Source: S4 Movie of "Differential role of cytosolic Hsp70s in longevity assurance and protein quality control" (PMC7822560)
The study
The authors compare the Hsp70 chaperones Ssa1/Ssa2 and Ssa4 in Saccharomyces cerevisiae, testing what each does in protein quality control (aggregate formation, placement, clearance and protein degradation) and in replicative lifespan. Hsp104 is a disaggregase that is recruited to protein aggregates.

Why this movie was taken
It shows cells lacking the HSP104 gene (hsp104Δ), to go with movies of wild type and Hsp70 mutants. Green is guk1-7-GFP, a misfolding protein used as a reporter of protein aggregates; there is no separate marker for nucleus or nucleolus here. Cells were heat shocked at 42°C for 30 min, washed, placed on agar pads and imaged at 30°C. Single panel, 12 frames, one every 10 min, from 10 to 120 min after the heat shock (clock printed in the frames). Widefield microscope with Apotome, 100x objective; 10-image Z-stacks were taken, and the time lapses were bleach-corrected and aligned, so overall brightness over time should be read with care. No scale bar.

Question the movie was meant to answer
How is the misfolded reporter distributed in cells without Hsp104, and does that distribution change during recovery from heat shock?

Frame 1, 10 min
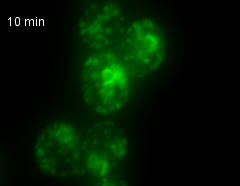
These budding yeast carry guk1-7-GFP, a guanylate kinase variant that loses its fold in the heat and so reports where misfolded protein goes. Normally, Hsp70s such as Ssa1/Ssa2 and their Hsp40 partners bind such proteins on aggregate surfaces and recruit Hsp104, a ring-shaped ATPase that threads trapped chains through its pore so they can be refolded or degraded. In other work, scattered stress foci also gather into a few larger inclusions, a step that guk1-7 needs Hsp104 to complete (PMC9636550). With HSP104 deleted, the movie asks what sorting and clearance remain when extraction is lost.

Ten minutes after the shock, the reporter is already unevenly distributed: each cell holds many small foci, many of them close to the cortex, plus one or two larger concentrations deeper inside. Misfolded protein can therefore cluster without Hsp104, as expected if aggregation itself needs no disaggregase. In two neighbouring cells the brightest deposit curves into a partial ring or crescent around a dimmer core, and the lower-right cell's lower patch has a dense bar along its outer side; other patches are more diffuse. In other work, the same 42°C, 30 min shock puts guk1-7 into ring-shaped assemblies matched to a nucleolar structure (PMC9636550), so the ring and crescent are probably nucleolar, though no marker here can show it. Wild-type cells in this study have similar rings and crescents at 10 min, so these do not result from losing Hsp104. The darker interior regions are probably vacuoles, which exclude the reporter.

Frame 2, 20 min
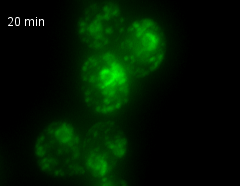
The cells hold on to nearly all of their misfolded reporter in this interval. Foci still line the cortex of every cell and the large deposits stay in place, so ten minutes at a permissive temperature has produced no obvious clearance or gathering into one site. That fits a loss of Hsp104: Hsp70 and Hsp40 can still bind aggregate surfaces, but pulling out tightly packed chains should be very slow.

The small foci differ between cells in how freely they move. In the two brightest cells several peripheral spots have changed position or left the focal plane, probably through diffusion and cytoplasmic crowding, and I cannot trace any into a lasting fusion. In the dimmer cell at the top, by contrast, nearly every focus sits where it was, as if held in place or packed into stiff cytoplasm. The deep deposits of the two brightest cells are steadier than their small foci. The central cell keeps its ring around a dimmer core, which argues for a stable structure bordered by reporter. In its upper neighbour the crescent now bounds a rounder, more evenly filled patch, and the lower-left cell's patch also looks rounder, consistent with a nuclear pool, though slight rotation or refocusing could do the same.

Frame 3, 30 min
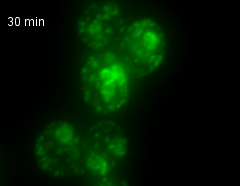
The cells still hold the reporter in both places, at the cortex and deep inside, but the deep pools are becoming better defined. In the upper-right cell the deposit is now a compact, sharply edged oval, filled throughout and brightest along one side. Having rounded over two intervals, it looks more like a bounded compartment than a loose cluster of foci. It could be the nucleus with a denser subregion, or the nucleolus alone, since guk1-7 rings formed at 42°C have been matched to a nucleolar structure (PMC9636550). In other work, misfolded cytosolic proteins enter the yeast nucleus with Hsp70 and Sis1, a route that need not require Hsp104; whether import is adding material here cannot be told.

In the central cell the ring's core is less distinct and a broad lobe below it stands out more, so my earlier case for a stable bordered structure is weaker. Reporter may be spreading within the deposit, or it may have tilted.

Small foci keep shifting in the brighter cells: two on the upper-right cell's inner side have faded or left focus. With plenty remaining in every cell, that is not evidence of general clearance.

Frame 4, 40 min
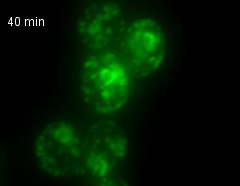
The deep deposits are keeping a persistent internal architecture while the material around them rearranges. The central cell's ring again encloses a clearer dimmer core, so the blurring at 30 min was probably tilt or focus rather than reporter filling the core, and the case for a stable structure bordered by reporter recovers. Below it, the broad lobe has given way to one compact focus in weaker haze. Reporter may have condensed there, or part of the lobe may have left the focal plane.

The upper-right cell's filled oval keeps its size, but its outer rim now stands out as a crescent, with diffuse reporter spreading inward from it. A bounded compartment with reporter denser on one side, such as a nucleus or nucleolus, remains possible.

At the central cell's upper-left cortex, neighbouring foci again form the short arc they made at 10 min. Its return after two frames as looser spots points to the same foci passing through focus more than to new clustering. Other cortical foci in the brighter cells shift or dim, but every cell still holds many, so neither general clearance nor collection into one site is evident.

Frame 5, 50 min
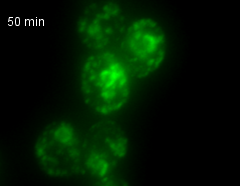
The cells keep their deep reporter pools in place while small cortical foci keep reshuffling in the two brightest cells, a split that suggests differently held populations there. The dimmer cells do not show it so clearly: in the top and lower-right cells most foci stay put as firmly as the deep patches. In the upper-right cell the crescent persists and now borders a rounder field of diffuse reporter. That favours a compartment with reporter denser on one side, perhaps a nucleus with its nucleolus, though this remains a guess. The central cell keeps both its ring around a dimmer core and its bright diagonal band; the core is at least as distinct as at 40 min.

Two changes seen at 40 min have not lasted: the cortical arc is separate foci again, and the compact focus below the ring is once more a broad lobe, so neither supports stable clustering or condensation. The lower cells' patches barely change. Fifty minutes into recovery, clearance is still not evident, consistent with lost Hsp104-driven extraction.

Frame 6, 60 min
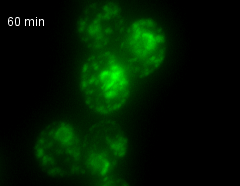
An hour into recovery, the cells still have their misfolded reporter divided between cortical foci and deep pools, with neither visibly emptying into the other. Bleach correction prevents a reading of total amount, but the persistence of both populations fits Hsp70 binding aggregates without Hsp104 to pull chains out.

The deep pools share a layout between cells. In the lower-right cell, the lower patch is a rounder, diffuse field in this frame, beside the dense bar that has marked its outer side since 10 min, and it resembles the upper-right cell's lasting crescent. A shared layout favours a common landmark, perhaps a nucleus with reporter concentrated at the nucleolus or nuclear edge, over chance clumping, though without a marker this is a guess.

The central cell keeps its inner arc and diagonal band, while the lobe below is again a compact focus. Because that lobe has now alternated between the two forms, tilt or refocusing is likelier than progressive condensation. Cortical foci in the two brightest cells shift again, without a lasting merger I can trace, while those of the top cell remain in place.

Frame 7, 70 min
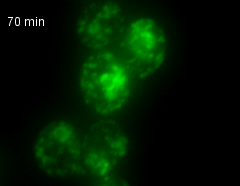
The cells are still holding misfolded reporter where it was, and the deep pools again outlast the finer pattern around them. The upper-right cell keeps its crescent against the diffuse field, and the central cell keeps its inner arc and diagonal band. Features that survive an hour of jostling are probably anchored to an organelle or too tightly packed to disperse, as expected if Hsp70 cannot open dense aggregates without Hsp104.

The central cell's lower focus has run into the band as one continuous mass. This could be coalescence, but that lobe has switched form before and detail is softer across the frame, so refocusing is likelier.

The lower-left cell's round patch now shows a faintly dimmer core, a weak echo of the central cell's ring. The lower-right cell's patch keeps its outer bar but is clumpier, so the common layout I proposed at 60 min is less secure. Cortical foci have shifted again but remain numerous, with no sign of collection into one site.

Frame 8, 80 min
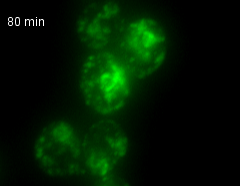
The cells' deep deposits keep their architecture: the central cell's ring is again complete around a dimmer core, closed on one side by the diagonal band. The lobe below is once more distinct and fainter, so the merging at 70 min was probably lost focus, not coalescence. A ring that returns this often argues for reporter wrapped around something that excludes it.

The upper-right cell's crescent now closes into a small loop with a slightly dimmer centre, set at the outer side of its diffuse field. If that field is the nucleus, the loop could outline the nucleolus, or a dense aggregate could be showing its shell; one frame cannot separate these from a change of tilt. The lower-left cell's faint core has filled in, so I would drop that parallel.

Cortical foci have shifted, and some along the upper-right cell's lower edge are dimmer, but every cell keeps many. Eighty minutes on, general clearance is still not evident.

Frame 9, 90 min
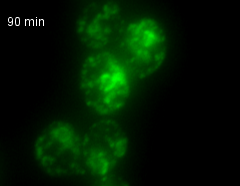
The cells keep their misfolded reporter in the same two places, and the main change is in how clearly the deep pools are outlined. In the lower-right cell, the field of the lower patch is rounded and diffuse again beside its dense outer bar, which has never been lost, so the layout shared with the upper-right cell, which I doubted at 70 min, regains some support. That cell's second patch, against its side cortex, now looks like a smooth, bounded oval. A single nucleus could account for only one of the two, so not every large deposit here need be nuclear.

The lower-left cell's patch again shows a faint rim, so I dropped that parallel too firmly at 80 min, though its coming and going suggests focus. The central cell's ring has loosened slightly beside its band, and the upper-right loop reads more as an open hook, so closure remains unreliable evidence. Cortical foci have shifted in the two brightest cells but keep their places in the top cell, and they remain numerous throughout: persistence without evident clearance, as expected without Hsp104.

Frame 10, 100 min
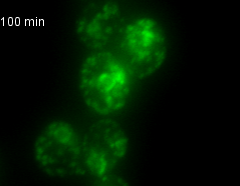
The cells still have their misfolded reporter in cortical foci and deep pools, and the deep layout remains the more durable. The central cell's pool now looks like a rounded field, with a bright arc on one side and a thin straight band on the other. Its core is dimmer than this rim but brighter than the surrounding cytoplasm, so calling it a structure that excludes reporter was probably too strong. It may be a nucleus holding some reporter with denser material along its edge, although light from above and below the focal plane could also fill the core.

The lower-left cell's round patch keeps a faint rim, and the lower-right cell's lower patch keeps its outer bar. That cell's side patch has become uneven, weakening the bounded oval I described at 90 min. The upper-right cell's hook is a compact bar again, so its loop was not lasting.

Cortical foci rearrange without a traceable merger. Their persistence still fits slow extraction without Hsp104.

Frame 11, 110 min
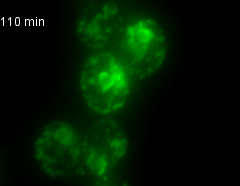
The cells still retain reporter in both places, but the upper-right cell's deep pool now shows its layout more plainly. Its compact bar has become a rounded body with a bright outer rim and a moderately filled core, set within a smoother diffuse field that tapers inward. I dismissed this cell's loop too firmly at 100 min, since a similar outline has returned. The body also lies nearer the cell's top edge than in the first hour, having drifted there gradually. At about a third by a quarter of the cell's width, it could be a nucleolus, the site matched to guk1-7 rings in other work (PMC9636550), with the wider field as nucleus, or it could be a small nucleus with the field as surrounding cytoplasm; a hollow-looking aggregate or a change of tilt also remains possible.

The central cell keeps its arc and band around a part-filled core, so the two cells look more alike. Its lower focus has faded, and several cortical foci in the central and lower-left cells blur into short strands. With rims and patches persisting, refocusing is likelier than clearance, which still fits poor extraction without Hsp104.

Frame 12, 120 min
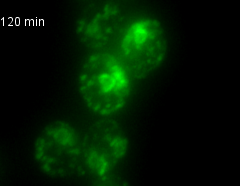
Two hours after heat shock, the cells still hold misfolded reporter in numerous cortical foci and large deep pools. The upper-right cell rearranges most: its rimmed body moves further inward and becomes a fuller oval, brightest at one end, while the diffuse field loses its inward taper and lies as a band against the cortex facing its neighbours. Its small foci change pattern at the same time, so the whole cell has probably rotated or shifted in focus, and I would not use this frame to decide whether body and field are separate structures. Over two hours that cell's deep pool has brightened while small foci along its lower edge have thinned. Because the other cells did not brighten in this way, bleach correction alone is unlikely to explain it; reporter may be collecting inward, or the body may be coming into focus.

The central cell's inner body looks rounder, with its straight band curving into the rim and a bright mass alongside. A nucleolus or nuclear edge carrying reporter remains plausible, but unproven. Strands along its lower cortex resolve into foci again, supporting refocusing at 110 min.

Overall, the reporter shifts locally without evident clearance or collection into one site. Wild-type cells in this study also begin with cortical foci and deep rings, but lose most small foci by 30 min and shrink the rings to a few bright spots or none. That contrast supports poor extraction without Hsp104, with one field seen per strain.

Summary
Heat unfolds guk1-7-GFP. Normally Hsp70 and Hsp40 bind the resulting aggregates and recruit Hsp104, which threads trapped chains out for refolding or degradation while scattered foci gather into fewer inclusions. These cells lack Hsp104. At 10 min their reporter is already split between many small foci, often cortical, and larger deep deposits, as in the study's wild-type movie, so clustering does not require the disaggregase. Wild-type cells then lose most small foci by 30 min (about 31 to 10 in the field), and their rings shrink to a few spots or none as the cytosol becomes even. Without Hsp104 the count stays near 70 throughout. Foci shift in the two brightest cells but hardly move in the top cell, and I can trace no merger. The central cell's ring around a dimmer core persists, apart from a blur at 30 min, and the lower-right cell keeps a dense bar from start to finish. The upper-right cell changes most: its compact body drifts by more than a quarter of the cell's width and brightens by 120 min. Dense aggregates that Hsp70 cannot open alone would explain the persistence, but extraction was not measured.

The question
Yes, for the visible pattern. Without Hsp104, the reporter occupies numerous, often cortical, foci plus one or two larger deep deposits per cell, clearest at 10 and 40 min, and 10 and 120 min together show no general clearance or collection into one site. Changes are local, as 90 against 120 min in the upper-right cell shows. The wild-type movie, same shock and timing, makes loss of Hsp104 the likely cause. Other work agrees: guk1-7 is cleared and gathered poorly in hsp104Δ cells (PMC9636550), and heat-inactivated luciferase regained no significant activity there over 180 min (PMC5440654). Rings and crescents are probably nucleolar, since guk1-7 rings formed at 42°C match a nucleolar structure (PMC9636550), but this movie has no marker. Bleach correction prevents reading total reporter loss, a steady pattern could conceal turnover, and only about five cells are well seen.

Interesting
First, rings and crescents form with or without Hsp104, but only wild-type cells dissolve them. Emptying the probable nucleolar pool, like clearing cortical foci, may therefore need Hsp104. Confidence is moderate for the contrast and low for the compartment; a nucleolar marker such as Sik1-RFP in both strains would test it.

Second, small foci differ between cells. In the top cell several can be followed at almost the same spot for two hours, whereas in the two brightest cells they shift every ten minutes and the deep pools outlast their pattern. Foci may be tethered to an organelle such as ER, or the still cell's cytoplasm may be stiff or the cell unhealthy. I am fairly sure of the difference, not its cause; fast three-dimensional tracking with ER and viability markers would separate these.

Third, I see no new bud or enlargement in the well-seen cells over two hours; the lower-left cell's outline stays constant. Two free-standing wild-type cells, imaged in the same way, enlarge by roughly 30 to 45% in outline area between 20 and 120 min, so pad and light stress alone are a poor explanation. Cells without Hsp104 may resume growth late. In other work hsp104Δ cells survive a shorter shock at 43°C (PMC5440654), so arrest need not mean death. Confidence is moderate, from one field per strain; brightfield imaging with unshocked controls and colony counts would test it.

